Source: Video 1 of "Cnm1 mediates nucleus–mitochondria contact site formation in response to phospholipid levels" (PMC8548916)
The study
The authors use fluorescence and electron microscopy and high-throughput imaging screens in Saccharomyces cerevisiae to look for places where mitochondria and the nucleus lie close together, and for proteins that take part. One protein they follow up is Ybr063c, which was previously uncharacterized.

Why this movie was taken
It is a time-lapse of living yeast cells in which Ybr063c is expressed from a galactose-inducible (GAL) promoter, filmed as expression is activated. Green is Nsg1-GFP, a nuclear ER protein used to mark the nucleus (nuclear envelope). Red is MitoTracker Orange, a dye that stains mitochondria. Yellow is where green and red signals overlap in the image. Ybr063c itself is not stated to be labelled. There is a single panel showing several cells, with 19 frames of 500 by 500 pixels. No clock or scale bar is visible in the two frames seen, and the frame interval and the exact time of galactose addition are not given. No control strain is shown alongside.

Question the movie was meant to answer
When Ybr063c expression is switched on, does the arrangement of mitochondria relative to the nucleus change over time, and if so, how?

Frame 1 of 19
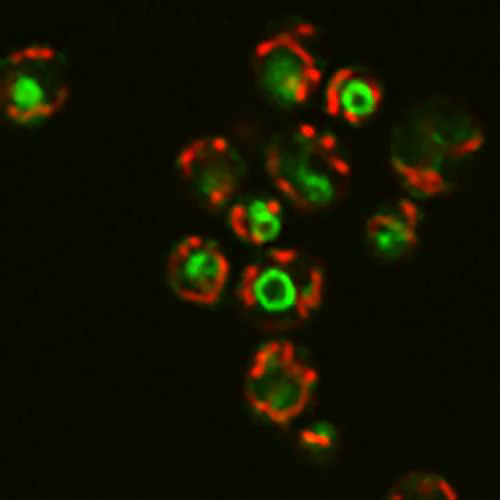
These are budding yeast cells about to be tested for whether one protein can change where mitochondria sit relative to the nucleus. Nsg1-GFP, an ER membrane protein concentrated in the nuclear envelope, outlines the nucleus. It forms a clean ring where the focal plane cuts the nucleus through its middle, and a filled patch where the plane probably grazes its surface. MitoTracker Orange loads into mitochondria largely according to membrane potential, so the bright tubules suggest energised organelles. In other work, yeast mitochondria form a branched network held near the plasma membrane by cortical tethers such as Num1, while fission, fusion and actin-based transport keep remodelling it. Galactose will drive Ybr063c from the GAL promoter; if the protein promotes contact, mitochondria should gather on the envelope as it accumulates.

At this point the arrangement looks mostly ordinary. In many cells, tubules and short segments follow the cortex, and around the clearest nuclear ring the mitochondria lie to the sides with most of the envelope bare. Overlap is limited to small spots, as in some of the smaller cells, where crowding or stacking in depth could bring the two signals together without a tether. Ybr063c is not visible here, so some early expression cannot be excluded.

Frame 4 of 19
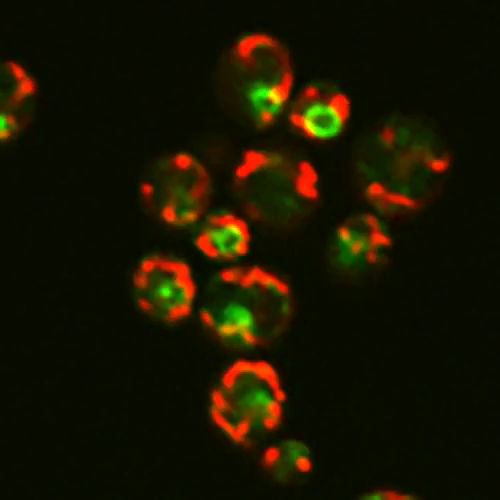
Mitochondria are beginning to take hold of the nuclear envelope in a few cells while their networks keep remodelling. In the uppermost cell, a mitochondrion running down the cortex meets the Nsg1-GFP envelope, and overlap stays at that edge as both organelles move, as a real contact would. Its small neighbour started with a bare ring; mitochondria now touch roughly a third or more of it. The touching points move around the ring between frames, so these contacts are probably still short-lived, but their total extent is growing. The small central cell now has mitochondria almost encircling its nucleus, but it has little cytoplasm to separate them.

Elsewhere, cortical anchoring probably still dominates. The large central cell shows two thick clumps at the periphery where it had separate segments; its nucleus has meanwhile dropped out of view, so the focal plane may simply be cutting a different part of the same network. The cell that had the clearest bare ring now shows mitochondria across its nuclear signal, but its nucleus has left mid-section, so they may lie above or below it. If Ybr063c is accumulating, its effect is not yet uniform.

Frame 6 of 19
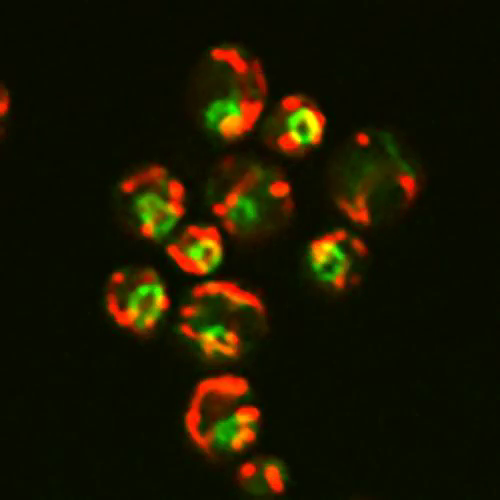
Mitochondria are now holding to the nuclear envelope in several cells while the rest of each network keeps moving, as expected if Ybr063c is starting to add adhesion between the two organelles. In the uppermost cell the mitochondrion already at the nucleus has become a thick mass covering more of that edge. In the large cell below centre, tubules stay on the nuclear signal throughout and now form a small loop there, and near the cluster's bottom several mitochondrial lobes press against one nuclear side. The small upper neighbour's overlap has become an arc along its ring, though its position still shifts.

Long cortical tubules persist in the same cells, so plasma-membrane anchoring has not been lost. More nuclei are also in focus, which by itself exposes more overlap. The large central cell shows long tubules and then short pieces again as its nucleus returns to view; the focal plane is probably sampling different parts of a mobile network, so its changing outline says little about fission or fusion.

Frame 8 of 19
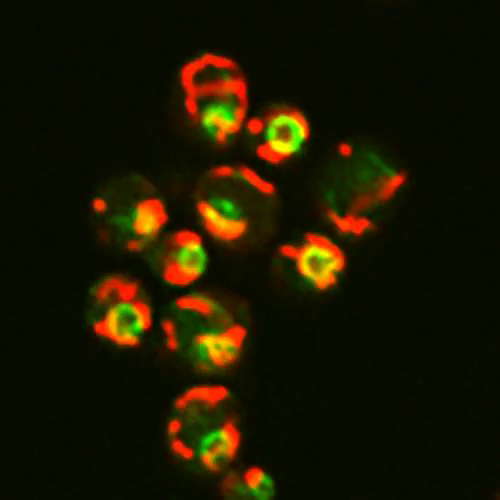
Contact is spreading along the nuclear envelope instead of staying at single points, as expected if accumulating Ybr063c adds adhesion that lets a mitochondrion zipper onto the nuclear surface. The clearest case is the small cell below the dim right-hand one: its mitochondria first crowd around the nucleus, then follow nearly the whole Nsg1-GFP ring, with one short tubule projecting outward. This nucleus is now cut through its middle, so mitochondria lying above or below cannot easily explain overlap around the rim.

In the large central cell, a tubule beside the nucleus becomes a thick crescent overlapping one edge, though the nucleus also lies near the cortex and may trap it there. The left-hand cell's scattered segments give way to a mass at its nuclear region.

The response remains uneven. The uppermost cell keeps a large cortical network alongside its nuclear contact, and the small central cell shows less wrapping than before, so attachment is probably still partial or reversible.

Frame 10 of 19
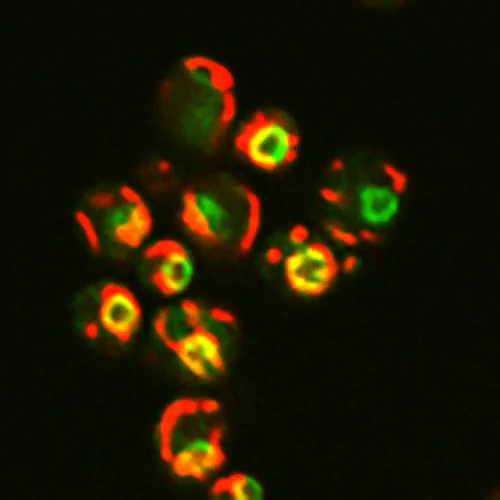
Mitochondria are now wrapping whole nuclei in some cells, and the wrapping lasts, which favours stable adhesion over chance encounters. In the lower-left cell, mitochondria covered only part of the envelope; they now enclose the Nsg1-GFP ring, leaving one small separate piece. The small cell below the dim right-hand one keeps its wrap while its outward tubule gives way to isolated spots, through fission or tubules leaving the focal plane. Another mitochondrial spot lies just outside it with faint ER signal, possibly in an emerging bud. The small upper neighbour's overlap now covers most of its ring, so its scattered early contacts have joined into a continuous coat.

The dim right-hand cell is a useful contrast: its nucleus has come into focus with a bare envelope and its mitochondria are scattered near the cortex. A sharp nuclear section therefore does not create overlap by itself. That cell probably has little Ybr063c, since GAL induction can vary between cells, but its level is not visible.

Several larger cells are intermediate, with mitochondria massed on one nuclear side and tubules still along the cortex. The uppermost cell's nucleus has left focus and cannot be judged.

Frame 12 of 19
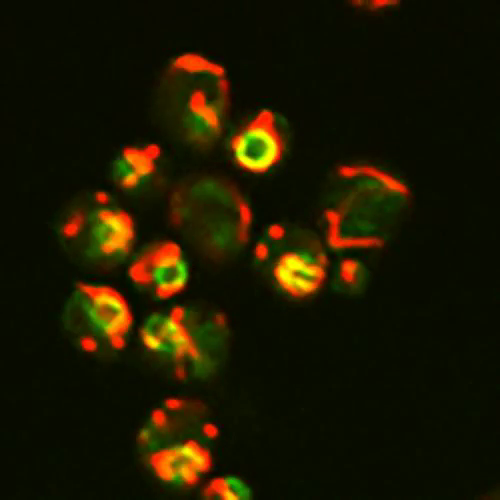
Mitochondria now stay with the nuclear envelope even as nuclei shift, which favours physical attachment. In the large cell below centre, the Nsg1-GFP nucleus elongates along one edge of the cell and then reappears about a quarter-turn around the periphery, with mitochondria along its flank throughout; some of this apparent travel could be a change in focus. The small upper neighbour's ring is now overlapped almost all the way round. In the bottom cell, the long cortical tubule is replaced by spots while the perinuclear mass persists, perhaps through fragmentation or loss from the focal plane.

Coverage remains dynamic: the lower-left wrap has opened on one side, so a closed ring need not be permanent. The dim right-hand cell still has long cortical tubules, but its nucleus, like the large central cell's, can no longer be judged.

The small body below that dim cell now clearly contains ER and mitochondria and is probably a bud. Another small body comes into focus beside the large central cell, with mitochondria overlying an Nsg1-GFP patch that need not be a nucleus.

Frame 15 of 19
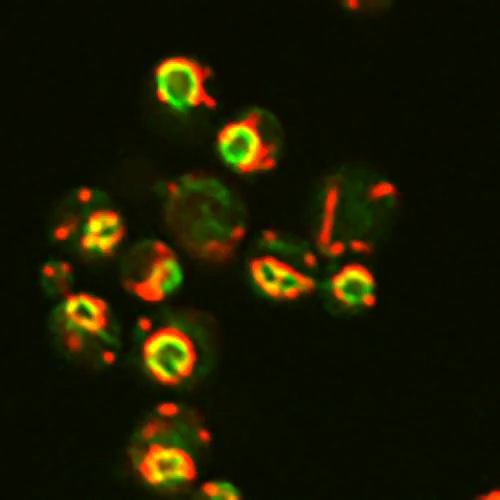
Perinuclear wrapping is now the common arrangement, and it appears to survive nuclear division. In the large cell below centre, mitochondria go from a one-sided attachment with a crossing tubule to a nearly complete shell, as the nearby tubules disappear from view. This fits adhesion from accumulating Ybr063c drawing the network onto the envelope, though Ybr063c itself is unseen.

The bud below the dim right-hand cell first holds elongated mitochondria, then an Nsg1-GFP ring largely covered by mitochondria. The wrapped neighbour's nucleus tapers toward it, so that cell is probably the mother and anaphase has passed a nucleus into the bud. In the lower-left cell, a mitochondrial tubule first runs from the perinuclear coat through the neck into a tiny new bud; the bud then holds its own mitochondria while the coat closes again. A coated nucleus can therefore still supply mitochondria to a bud.

The uppermost nucleus reappears largely wrapped, but its abrupt change of position may reflect focus. The small upper neighbour has regained a bare arc, while the dim right-hand cell keeps cortical tubules: coverage remains dynamic and uneven.

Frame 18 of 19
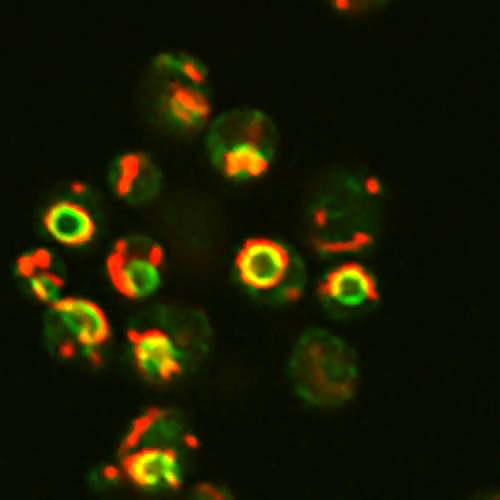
Nuclear division now seems to finish with mitochondria still on both nuclei, though not equally. The wrapped mother beside the dim right-hand cell had a tapered nucleus; it rounds up within a nearly closed mitochondrial shell. Its daughter's nucleus becomes almost fully covered and then loses part of the coat, leaving about a third of the ring bare. In the lower-left cell, the nucleus stretches toward the growing bud with mitochondria along its outer flank, and Nsg1-GFP with overlapping mitochondria appears in the bud near the neck, so mitochondria probably stay attached during anaphase.

Attachment still leaves mitochondria free for inheritance. In the bottom cell a mitochondrion reaches from the perinuclear coat to the neck of a new bud, and the bud then contains one without a visible nucleus, probably pulled in by actin-based transport. The bud beside the large central cell also holds mitochondria without a visible nucleus; its change in apparent size, and that cell's disappearance, are mainly focus.

The left-hand cell's clumped coat becomes a smooth, complete ring once its nucleus returns to mid-section. The small central cell, also sharply sectioned, keeps mitochondria mainly on one side, so the response remains uneven, perhaps reflecting Ybr063c level. The bottom cell's cortical tubule is back, making my earlier suggestion of fragmentation less likely than movement out of focus.

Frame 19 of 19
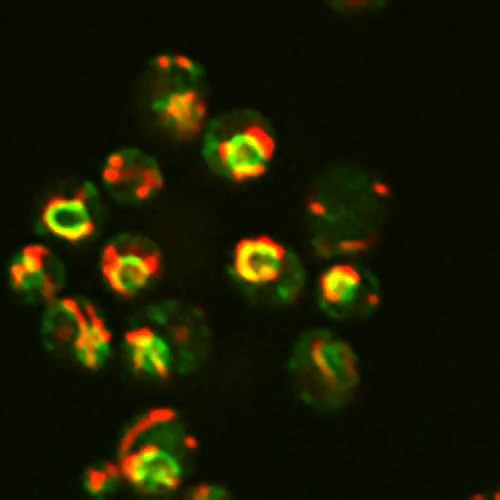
The movie ends with mitochondria held at the nuclear envelope in most cells whose nuclei can be judged, but the attachment is still being rearranged. In the small central cell, mitochondria that covered about a quarter of the Nsg1-GFP ring now flank it on both sides and overlap most of it, so even this slower cell can gain a coat. The wrapped mother's shell and the left-hand cell's ring each show a narrow gap, roughly a tenth of the circumference, so closure is not perfect. Fission, fusion or motor pulling could shift mitochondria along the envelope, though small focus changes could contribute.

In the lower-left cell, anaphase has progressed: Nsg1-GFP with overlapping mitochondria lies further inside the bud, while the mother's bright nuclear signal, also covered, now sits far from the neck. Mitochondrial strands run between that mass and the neck. Both separating nuclear regions therefore keep mitochondria. The bottom cell keeps its cortical tubule, and a chain of mitochondria now extends from its perinuclear coat into the bud.

Overall, the shift from mostly cortical to perinuclear mitochondria fits induced tethering. In other work, overexpressing Ybr063c (Cnm1), a nuclear protein, crowds mitochondria around the nucleus, and it is proposed to act with mitochondrial Tom70 (PMC9623421). Without a control or visible Ybr063c, this movie alone cannot exclude an effect of galactose.

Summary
Yeast mitochondria form a mobile network that, in other work, is held at the cortex by the Num1 tether (PMC12033498). Here, galactose induces Ybr063c while Nsg1-GFP marks the nuclear envelope and MitoTracker Orange the mitochondria. No frame interval is given, so times are frame numbers.

At frame 1 most mitochondria follow the cortex and the clearest nuclear rings are largely bare. By frames 4–6 mitochondria hold to one side of several nuclei. By frames 8–10 they enclose whole nuclei in some cells, and by frame 15 wrapping is common among nuclei in focus. In one small cell followed as a ring, mitochondria touch none of the envelope at frame 1, about 40% at frame 4, 65% at frame 6, 80% at frame 10 and nearly all by frames 11–13. This gradual spread suggests a zippering adhesion that builds as Ybr063c accumulates.

Attachment stays dynamic: coats open and close through frame 19, and some cells keep cortical tubules. Dividing cells still pass on mitochondria. Between frames 15 and 18, a mother and daughter beside the dim right-hand cell both keep mitochondria on their nuclei, although the daughter's coat becomes partial.

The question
Yes: mitochondria shift from a mostly cortical arrangement to one clustered on, and often wrapped around, the nuclear envelope. The share of the brightest Nsg1-GFP area overlapped by the brightest mitochondrial signal rises from 11% at frame 1 to 34% at frame 4, 60% at frame 10 and about 70–75% from frame 12 on, apart from a small dip at frame 17. This was measured with equal area fractions, so brightening dye does not explain it. The rise is mostly complete by frames 11–13. Overlap around mid-section rings is the best evidence, because mitochondria above or below the nucleus cannot easily explain it. The bare, sharply focused ring at frame 10 shows that focus alone does not create overlap.

The movie answers the descriptive question clearly but the cause only partly. Ybr063c is unseen and there is no control strain. Galactose raises respiration compared with glucose (PMC2847992) and, in other work, many galactose-grown cells have constricted mitochondria (PMC12215465), so the sugar itself could contribute. Independent work in which Ybr063c (Cnm1) overexpression clusters mitochondria at the nucleus (PMC9623421) favours tethering. Light microscopy also cannot prove membrane contact.

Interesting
1. Cells respond unequally. The dim right-hand cell has a bare nucleus at frame 10 and cortical mitochondria to the end, while its neighbour is wrapped; its nucleus cannot be judged later. Ybr063c level, age or a limiting mitochondrial partner could explain this. The difference is clear, its cause is not. Tagging Ybr063c and relating its level to coverage in each cell would test it.

2. The nuclear coat may supply buds. A mitochondrion runs from the lower-left cell's coat into its new bud at frame 13, and another chain extends from the bottom cell's coat into its bud at frame 19, before any nucleus is seen there. Later, mitochondria lie along the lower-left nucleus as it stretches and separates (frames 18–19), so some might travel with it. I am moderately sure of the association, not of co-transport. Fast three-dimensional imaging in cells lacking Mmr1, which links mitochondria to the bud-directed motor Myo2 (PMC9010424), would separate motor pulling from travel with the nucleus.

3. Cortical and nuclear attachment may compete. The bottom cell keeps a cortical tubule beside its perinuclear mass (frames 10 and 19), and coats reopen elsewhere. This is tentative, since focus changes contribute. Deleting Num1 should speed wrapping if the tethers compete; shutting off GAL expression would test reversibility.

